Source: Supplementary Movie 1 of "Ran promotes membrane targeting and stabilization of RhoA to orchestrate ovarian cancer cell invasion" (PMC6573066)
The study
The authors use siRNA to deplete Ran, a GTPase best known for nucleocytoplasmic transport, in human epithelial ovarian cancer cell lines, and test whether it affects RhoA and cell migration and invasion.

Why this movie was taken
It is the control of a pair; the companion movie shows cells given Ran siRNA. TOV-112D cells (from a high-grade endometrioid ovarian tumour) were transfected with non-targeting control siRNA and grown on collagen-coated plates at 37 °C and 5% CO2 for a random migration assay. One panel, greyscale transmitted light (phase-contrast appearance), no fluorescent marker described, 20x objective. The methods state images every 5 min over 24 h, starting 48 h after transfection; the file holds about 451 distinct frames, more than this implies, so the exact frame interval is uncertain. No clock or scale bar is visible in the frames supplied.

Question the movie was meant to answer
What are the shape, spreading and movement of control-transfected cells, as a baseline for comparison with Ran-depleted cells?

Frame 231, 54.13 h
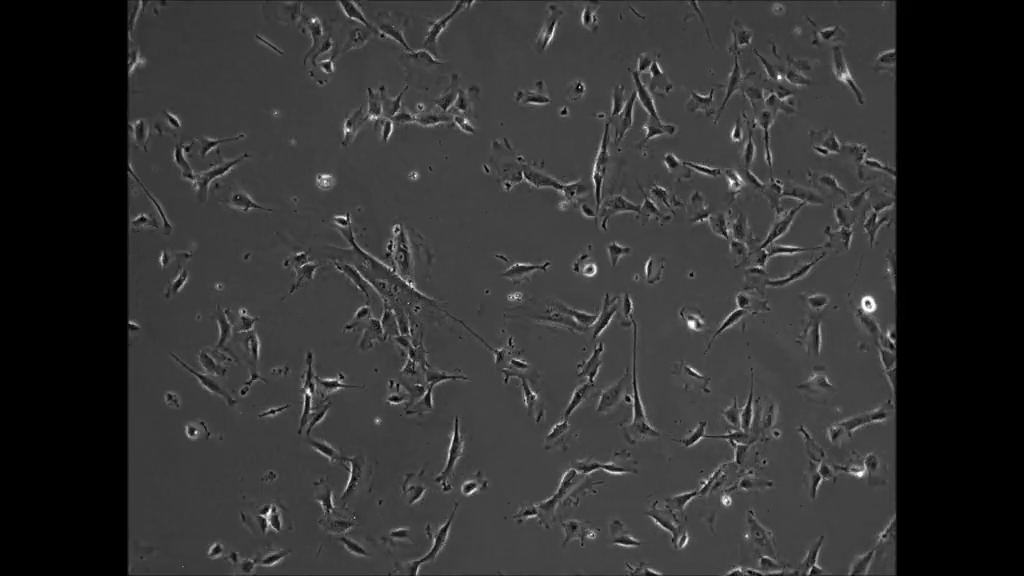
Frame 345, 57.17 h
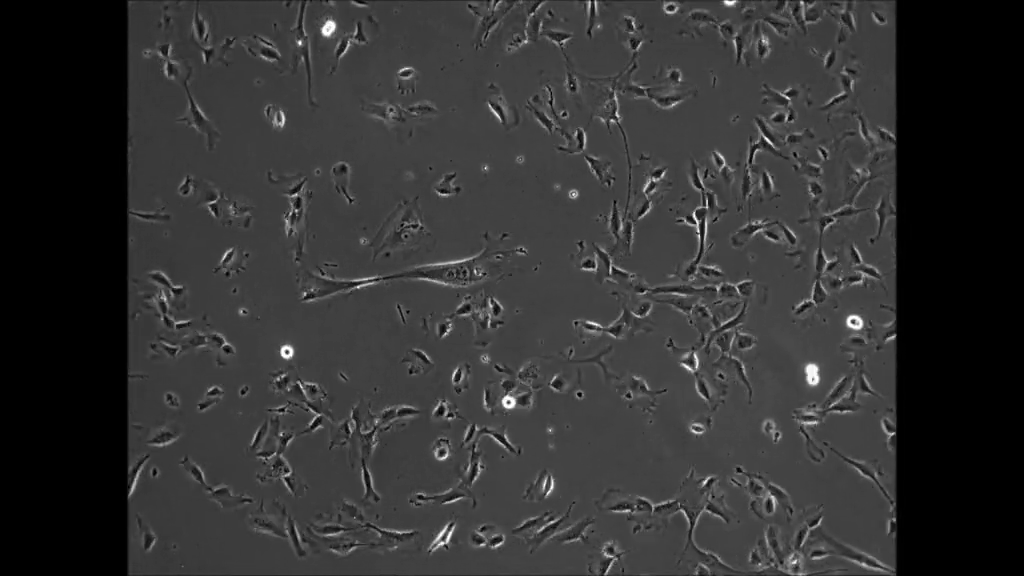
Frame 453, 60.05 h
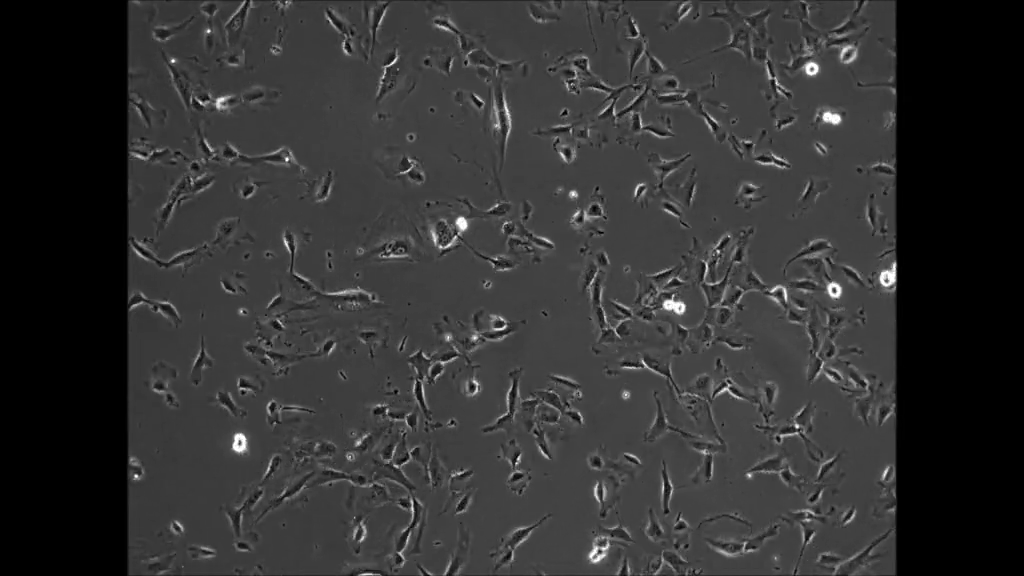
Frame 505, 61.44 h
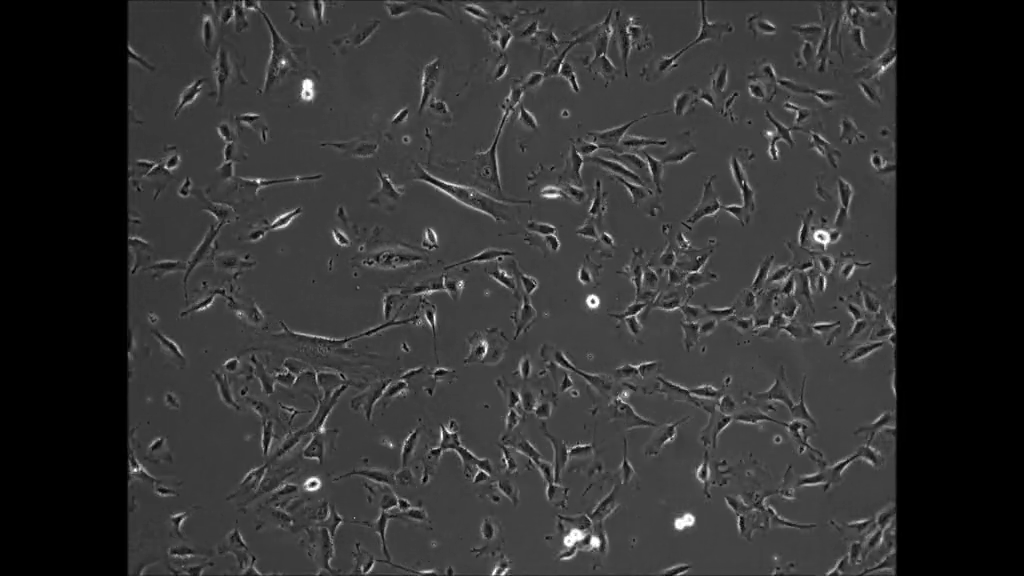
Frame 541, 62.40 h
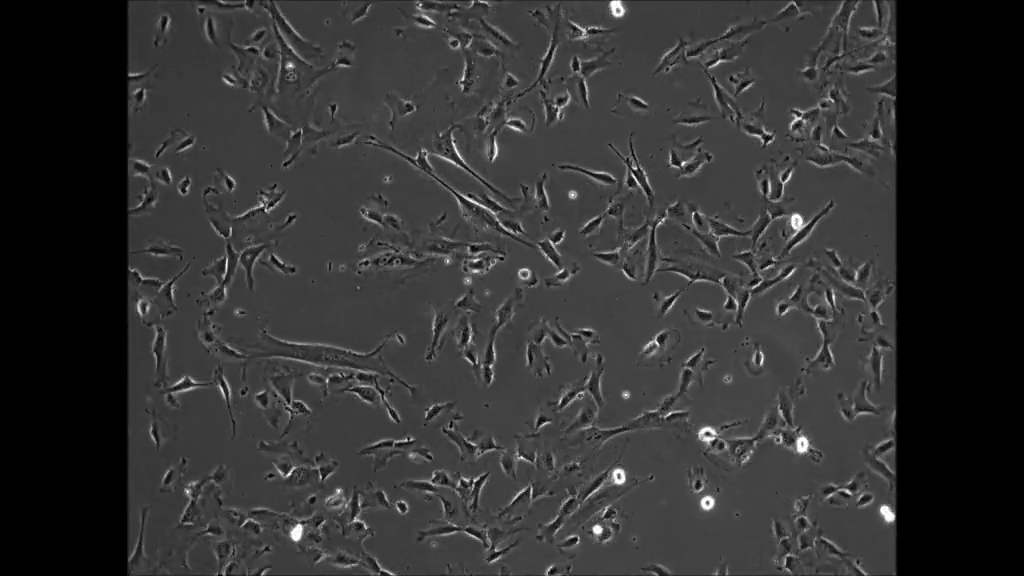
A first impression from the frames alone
A giant cell with at least two nuclei stops migrating, rounds, shows about three lobes, partly merges, then parts into two flat motile cells. Seen: a fan with at least two nuclei (57.17 h) collapses into a thick refractile body (57.60 h) and a sphere (about 57.9-58.27 h). It has about three lobes at 58.29 h, two by 58.40 h and one bright body at 58.56 h, and two large flat cells by about 59.9 h. Known: cells with extra centrosomes can build multipolar spindles, and furrows can regress. Inference: a polyploid cell entered mitosis from migration, attempted a multipolar cleavage and still produced motile progeny. If common, such divisions would feed the size variation in this line. Chromosomes are not visible, so both division and lobe number are inferred.

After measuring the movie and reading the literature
A giant cancer cell rounds and divides abnormally
In the control movie, one very large cancer cell with two or more nuclei (one such event seen) rounds up, bulges into three lobes for a single frame, and parts into two large cells that keep moving; no DNA marker shows how its chromosomes were shared.

This is one cell in one movie, without a chromosome marker, so chromosome condensation, spindle polarity and DNA content could not be tested.

The control movie holds a few cells far larger than their neighbours. One can be followed from about frame 241 with two clear nuclei and possibly a third. At frames 357-361 its front collapses, and by 371 the body is a sphere on a thin thread leading to its old tail. The sphere arises from this one cell.

It is the largest of 163 automatically detected events that round and then elongate: 439 px against a median of 157 and a next largest of 245 (276 under another filter). It stays bright for 16 kept frames before the detected cleavage, against a median of 5 and a 95th percentile of 8. It is not the longest: the maximum is 43, in tracks I did not check by eye.

At frame 387 the outline is three-lobed; by 391 there are two masses. A multipolar furrow pattern is possible, about even odds. It rests on one saturated frame. The automatic counter read two lobes, and 2 of 8 ordinary divisions also met the boundary criterion, through neighbours or a blob. A bipolar division with a bleb remains open.

The reported partial merger is not supported. Bright area halves between 389 and 397 while flat granular cytoplasm appears beside it: one half has flattened first. A boundary is visible at 407-411, then gaps crossed by bands of cytoplasm, and parting at 447. Bridges, furrow failure and overlap cannot be separated. No third large daughter is seen. Both large cells migrate afterwards; their nuclei cannot be counted.

The foot of the retained tail, 80 px from the sphere, seems by eye to flatten from 377, before lobing. My texture measure went the other way, and neighbours enter the area, so this is a lead only.

The paper does not report this in the text searched, or in Fig. 5a and Supplementary Fig. 1b, which show the experiment. The Ran siRNA movie could not be tested. The main result is a known kind: spontaneous tripolar mitosis with viable progeny and cytokinesis failure in MCF10A, multipolar division of fused polyploid cells in control MGC-803 and MCF-7, and multipolar mitosis of ovarian giant cells. What is left is a clear single example in TOV-112D. DNA and centrosome imaging would settle polarity; adhesion imaging would test the tail.

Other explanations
1) Bipolar division with a polar bleb as the third lobe: about 0.4. For: two masses by 391, two final cells, smallest third lobe, saturation, automatic count of 2, ordinary cells reaching three maxima in 2 of 8. Against: three distinct rounded lobes by eye at 387, four maxima at 389.
2) Furrows regressed fully and one multinucleate cell later tore in two by migration: about 0.15. For: bands of cytoplasm cross the gap at 415-443 and the break at 447 comes as the halves diverge. Against: a boundary line persists at 407-411; overlap of two cells would look the same.
3) Original cell plus a second overlapping cell, no division: about 0.02. Against: the sphere stands alone at 367-385 apart from small cells beneath, and both big cells emerge from it.
4) Non-mitotic rounding without division: about 0.07. For: no DNA marker and a longer round phase than most. Against: lobing and separation into two persistently motile cells.
5) File or display artefact: about 0.01. Against: continuous frames. Saturation does limit lobe counting.

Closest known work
NEAREST: PMC13325660 (opened, passages read): SPONTANEOUS tripolar mitosis in untreated MCF10A, about 1-2%, progeny viable (99.4%), with cytokinesis failure during or after it giving polyploid cells. Same: spontaneous, viable progeny. Differs: different line, DNA dye, mothers not described as motile giants in the passages read. What is left as new is one example in TOV-112D, plus the unproven tail.
PMC6721694 (opened, passages): in MGC-803 and MCF-7, polyploid cells made by fusion divided multipolarly in 70.6% and 90.9% even in controls, bipolarly in 23.5% and 9.1%. Differs: other cancers, mainly heat-stressed.
PMC9957731 (opened, passages): ovarian HGSC polyploid giant cells in organoids; tripolar and multipolar mitosis, endomitosis. Differs: 3D, mainly endomitosis without cytokinesis in the passages read.
PMC7619237 (opened, passages): elongated endothelial cells can fail to round, keep active filopodia and even elongate in mitosis. Nearest to the tail. Differs: those bodies stay elongated; in 2D they report highly elongated cells retract more.
PMC10104879 (abstract only): integrins newly engaged in mitosis do not support spreading.
PMC7349700 (abstract only): unilateral furrows in multinucleate Dictyostelium.
PMC5177773, PMC3858113 (abstracts only): ovarian giant cells after treatment, and giant cells with budding progeny.

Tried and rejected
Automatic lobe counting (a check gave no output): read the giant as 2 and 19 of 162 others as 3 or more. Boundary maxima and concavities: show three at 387, but 2 of 8 ordinary divisions also qualify. Texture area of the tail: fell when spreading was expected. A suspected tripolar ordinary cell near (879,224), frames 559-581: no such division in the crop. Second giant mitosis: none among 163 events. Counting daughter nuclei in phase: not resolvable. Ran siRNA movie: detector not valid.

